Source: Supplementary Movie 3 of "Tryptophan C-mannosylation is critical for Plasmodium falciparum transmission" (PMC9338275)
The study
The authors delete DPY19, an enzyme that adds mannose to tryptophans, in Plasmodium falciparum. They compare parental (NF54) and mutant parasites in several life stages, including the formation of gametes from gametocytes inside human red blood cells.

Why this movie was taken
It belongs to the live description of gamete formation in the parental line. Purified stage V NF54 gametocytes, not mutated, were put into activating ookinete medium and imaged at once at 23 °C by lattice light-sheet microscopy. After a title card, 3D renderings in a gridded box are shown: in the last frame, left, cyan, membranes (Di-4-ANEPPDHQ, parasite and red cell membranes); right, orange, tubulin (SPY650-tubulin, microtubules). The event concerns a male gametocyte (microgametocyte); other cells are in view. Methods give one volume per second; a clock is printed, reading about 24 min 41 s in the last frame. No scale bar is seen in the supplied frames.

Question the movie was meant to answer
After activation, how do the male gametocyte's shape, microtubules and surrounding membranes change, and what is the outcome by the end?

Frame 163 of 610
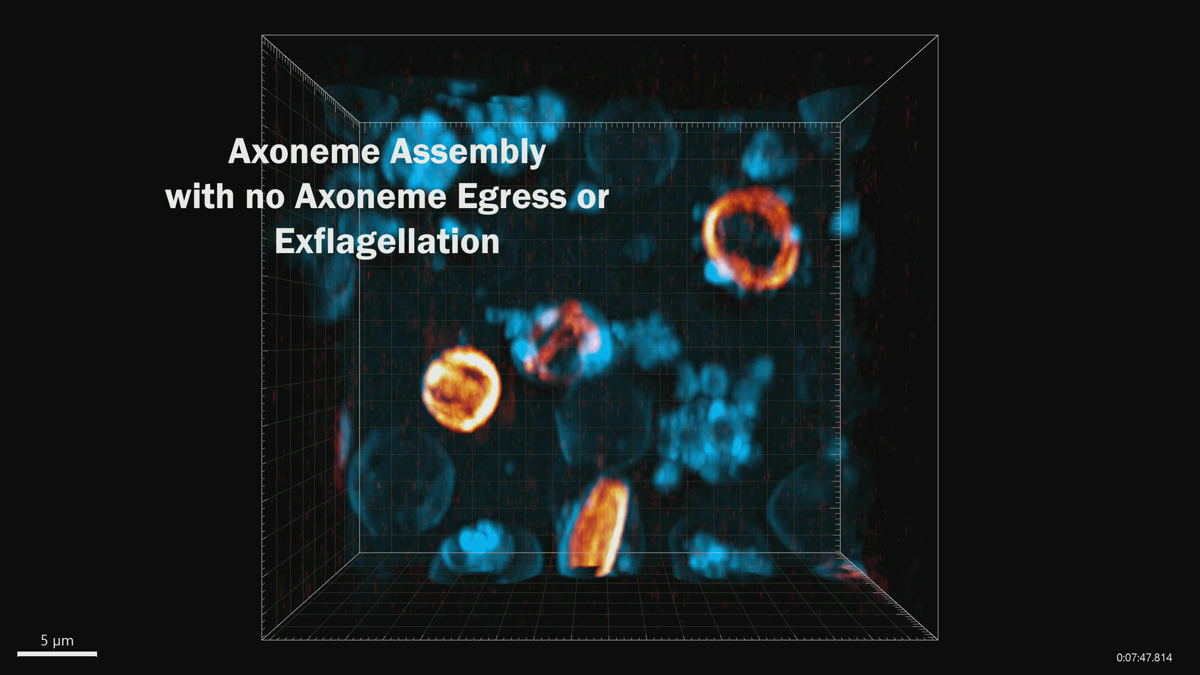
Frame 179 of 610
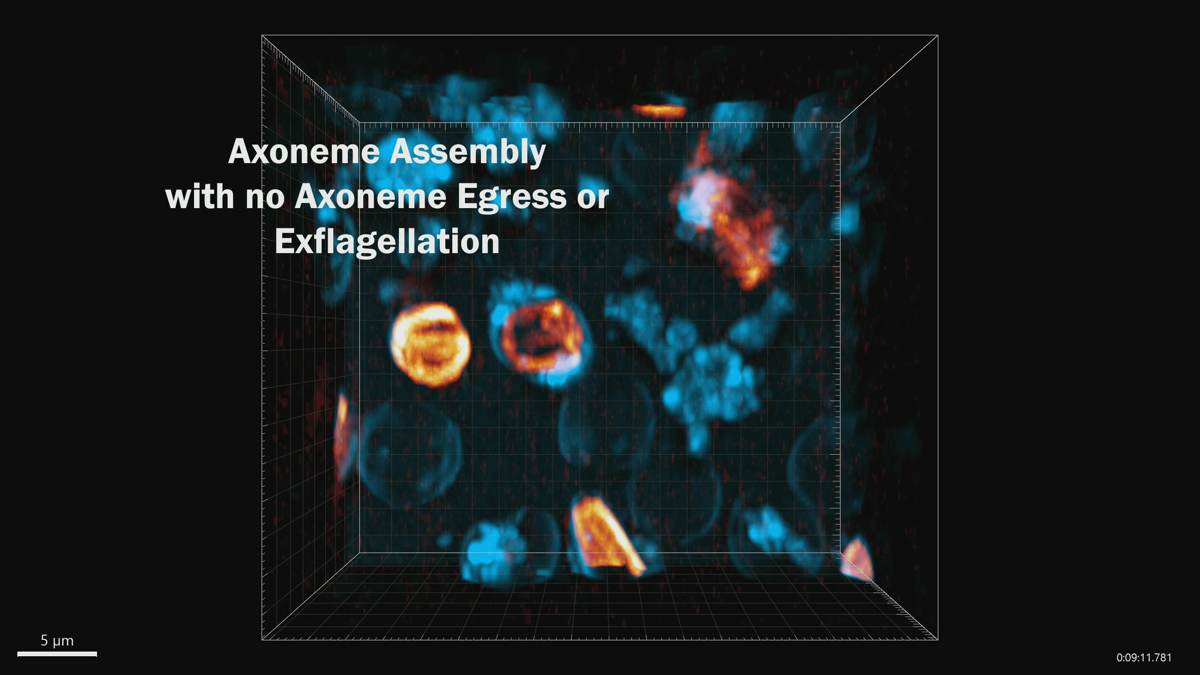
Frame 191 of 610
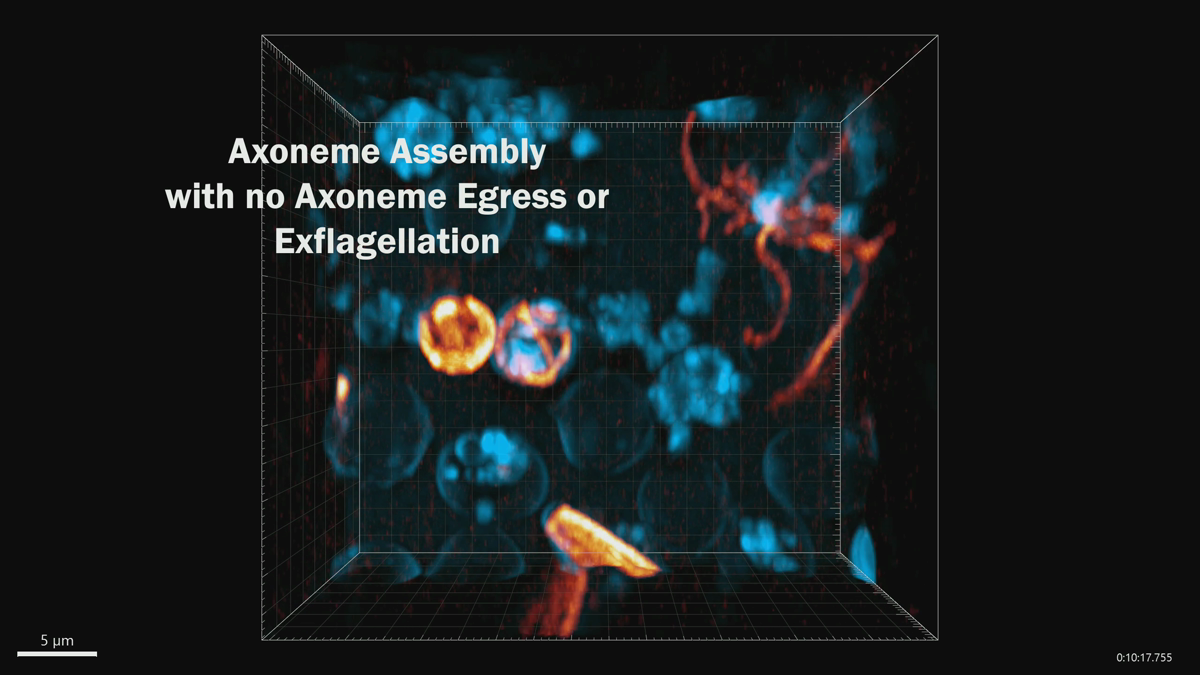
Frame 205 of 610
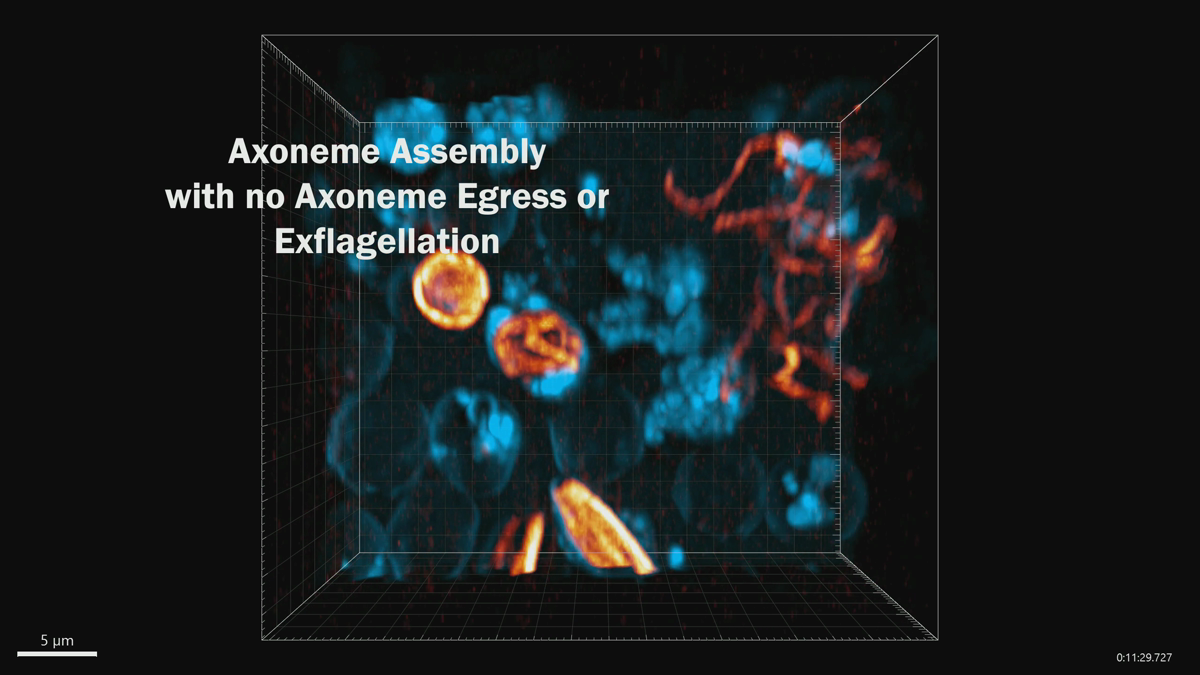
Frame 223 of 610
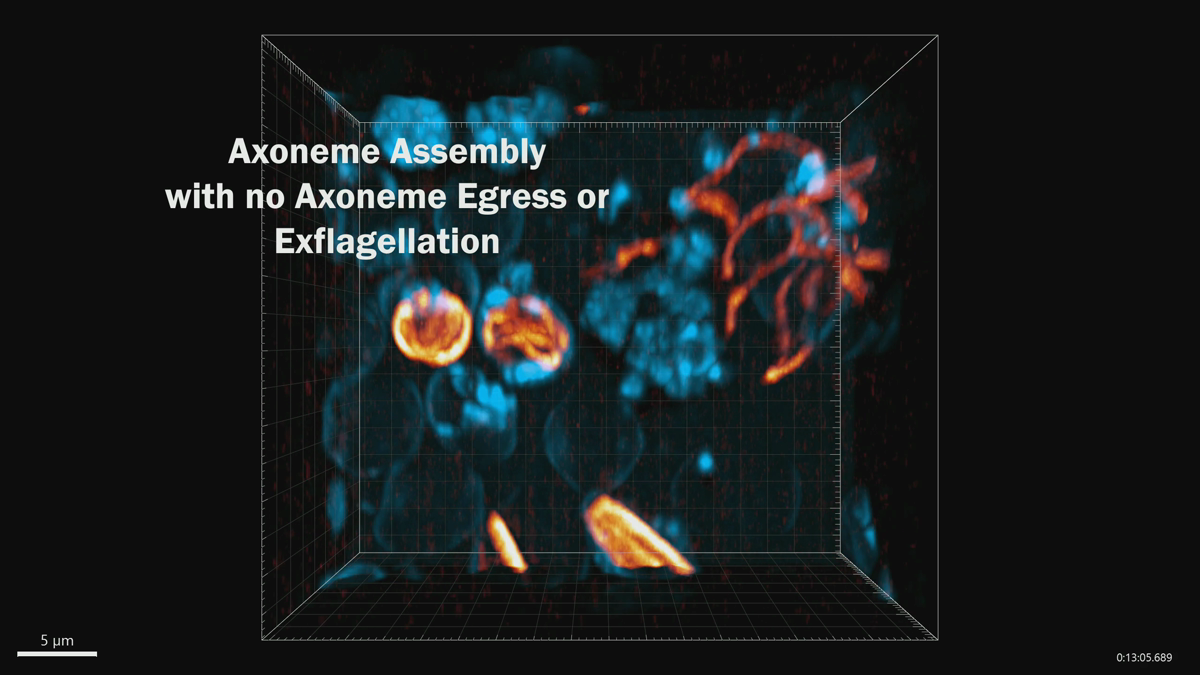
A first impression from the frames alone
The trapped male's microtubules form angular, crossing rods, while the successful male forms one smooth ring. Seen: before release the second male has a smooth SPY650-tubulin annulus around a dark centre (frames 163-174). The trapped male mostly shows straight or kinked bundles crossing at sharp angles (frames 192-244), with loop views only at some times (179, 296). Inference: the caption treats assembly as normal and egress as the only failure, but the bundle architecture may also differ. Axonemes may be kinked by confinement, disorganised, or not properly wrapped around the nucleus. The angularity could be the cause or the consequence of being trapped. Viewing angle is the main alternative.

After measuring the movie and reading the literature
Rods and rings do not separate failing males
The trapped male parasite does show crossing rods more than its neighbour, but three of four males that released their gametes showed rods too and one of two failed males stayed a smooth ring, so the look is better explained by the stage and viewing angle of normally coiled flagella than by a defect.

What cannot be settled comes first: without raw volumes I could not trace axonemes in 3D or measure kinking, and a rotation test using the cell's bright membrane patch was inconclusive (rho 0.26, p 0.062). The cause of the ring-to-rod changes is therefore inferred.

A male malaria gametocyte builds eight long axonemes inside a small round cell, so they must coil. The first reader saw crossing rods in a male that never released its gametes and a smooth ring in a neighbour that did, and asked whether the trapped male's microtubules were organised differently.

The difference in look is in the pixels. The trapped male is rod-like in 51% of frames, its neighbour in none. But it is overstated. At matched times the trapped male is rod-like in only 17% and ring-like in 48%; most rods come after the neighbour has gone. The neighbour also shows crossing bundles early, and the trapped male shows loops several times.

Across the six males scored, the look does not follow outcome. Rods are common in three of four males that release: an NF54 male already outside its red cell, a partly egressed NF54 male, and a mutant male still inside. They are absent in the fourth, the neighbour. Of two failed males, one has rods and the other, a mutant, stays a smooth ring. Just before release two are bars and two are rings. Six cells, two of them mutant, cannot exclude a weak link.

The likeliest explanation, about 70%, is ordinary anatomy. Volume electron microscopy in P. berghei shows axonemes coiled as a band around the nucleus, and live P. falciparum imaging also shows coiling. A band is a ring face-on and bars from the side, as a simulation reproduces. In the trapped male after frame 443, rod-like frames have narrower outlines (rho -0.47, p 0.015). Against this, all frames together give -0.12, the simulation predicts nearly -1, and four of the six males show no significant relation. Real reshaping contributes: the fully egressed male becomes most bar-like as it elongates at release.

The source paper reports axoneme assembly without exflagellation in such males and displays both looks in Fig. 4, but in what I read it does not discuss coil shape; Supplementary Fig. 7 shows only cells already exflagellating.

The proposed architectural defect is not supported. A late polygonal, spiked ring is a single-cell curiosity. What remains new is a small negative count.

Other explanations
1. Reshaping over time without rotation (tightening, loosening, early motility): about 20% as the main cause, likely a contributor. For: Movie 1 goes from median 0.95 to 1.39 as it elongates at release; Movies 2 and 4 change form before release; weak rotation test. Against: repeated reversals in the trapped cell.
2. Confinement kinks axonemes: about 5%. For: Movie 4, inside the red cell, has membrane peaks and straight crossing bars. Against: Movie 1 has bars outside the red cell; Movie 5 is confined and smooth. Kinking itself not measured.
3. Faulty or badly wrapped axonemes cause the failure: about 5%. For: this cell is rod-like most of the time. Against: it shows full loops; releasing males look alike. Light microscopy cannot show 9+2 completeness; untested.
4. Small size makes the coil look angular: under 5%. It is about 27% smaller than its neighbour at matched time, but about 2.5 um is similar to the early radii of releasing males in Movies 1 and 2 (2.4-2.5 um, nominal).
5. Noise, saturation, duplicate frames: under 3%; the contrast survives de-duplication.

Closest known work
Nearest: PMC10719364 (opened by passages): P. berghei volume EM; axonemes coil around the nucleus in opposite directions as an axonemal band, shown in rotated 3D models. Same: the anatomy that gives ring and bar views. Differs: other species, fixed cells, no comparison of failed and releasing males seen.
PMC8853644 (opened by passages): live P. falciparum, SiR-tubulin; axonemes coil around the parasite body. Differs: no ring/rod comparison by outcome seen.
PMC8789139 (opened by passages): about 14 um axonemes lie coiled around the nucleus; disorganised in SRPK1-deficient cells. Differs: a genetic defect.
PMC5104695 (opened by passages): MTRAP-knockout males form motile flagella but stay enclosed, beating as a thick bundle. Same: assembly without egress. Differs: mutant; no such bundle identified here.
PMC5824807 (search abstract only): egress phases.
Left as new: only the negative count that coil look did not track outcome in six filmed males.

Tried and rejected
Rods as a mark of failure: rejected (3 of 4 releasing males have rods; 1 of 2 failed males has none). Confinement as sole cause: rejected by Movie 1 (outside the red cell) and Movie 5. Duplicate frames: removed, contrast kept.
Results that went against my reading: outline-hollowness rho -0.12 over all trapped frames; the 443 start was chosen after seeing the data, though starts from 431 on stay negative; not significant in Movie 1 (p 0.275), Movie 4 (0.061), Movie 5 (0.606) or the neighbour (0.130); rotation test with the membrane patch inconclusive (p 0.062); Movie 1's highest values (1.39 median) coincide with real elongation, not tilt.
My first draft said rods accompany success in three of three; counting the neighbour it is three of four. Not possible here: 3D tracing, axoneme number, length or curvature.

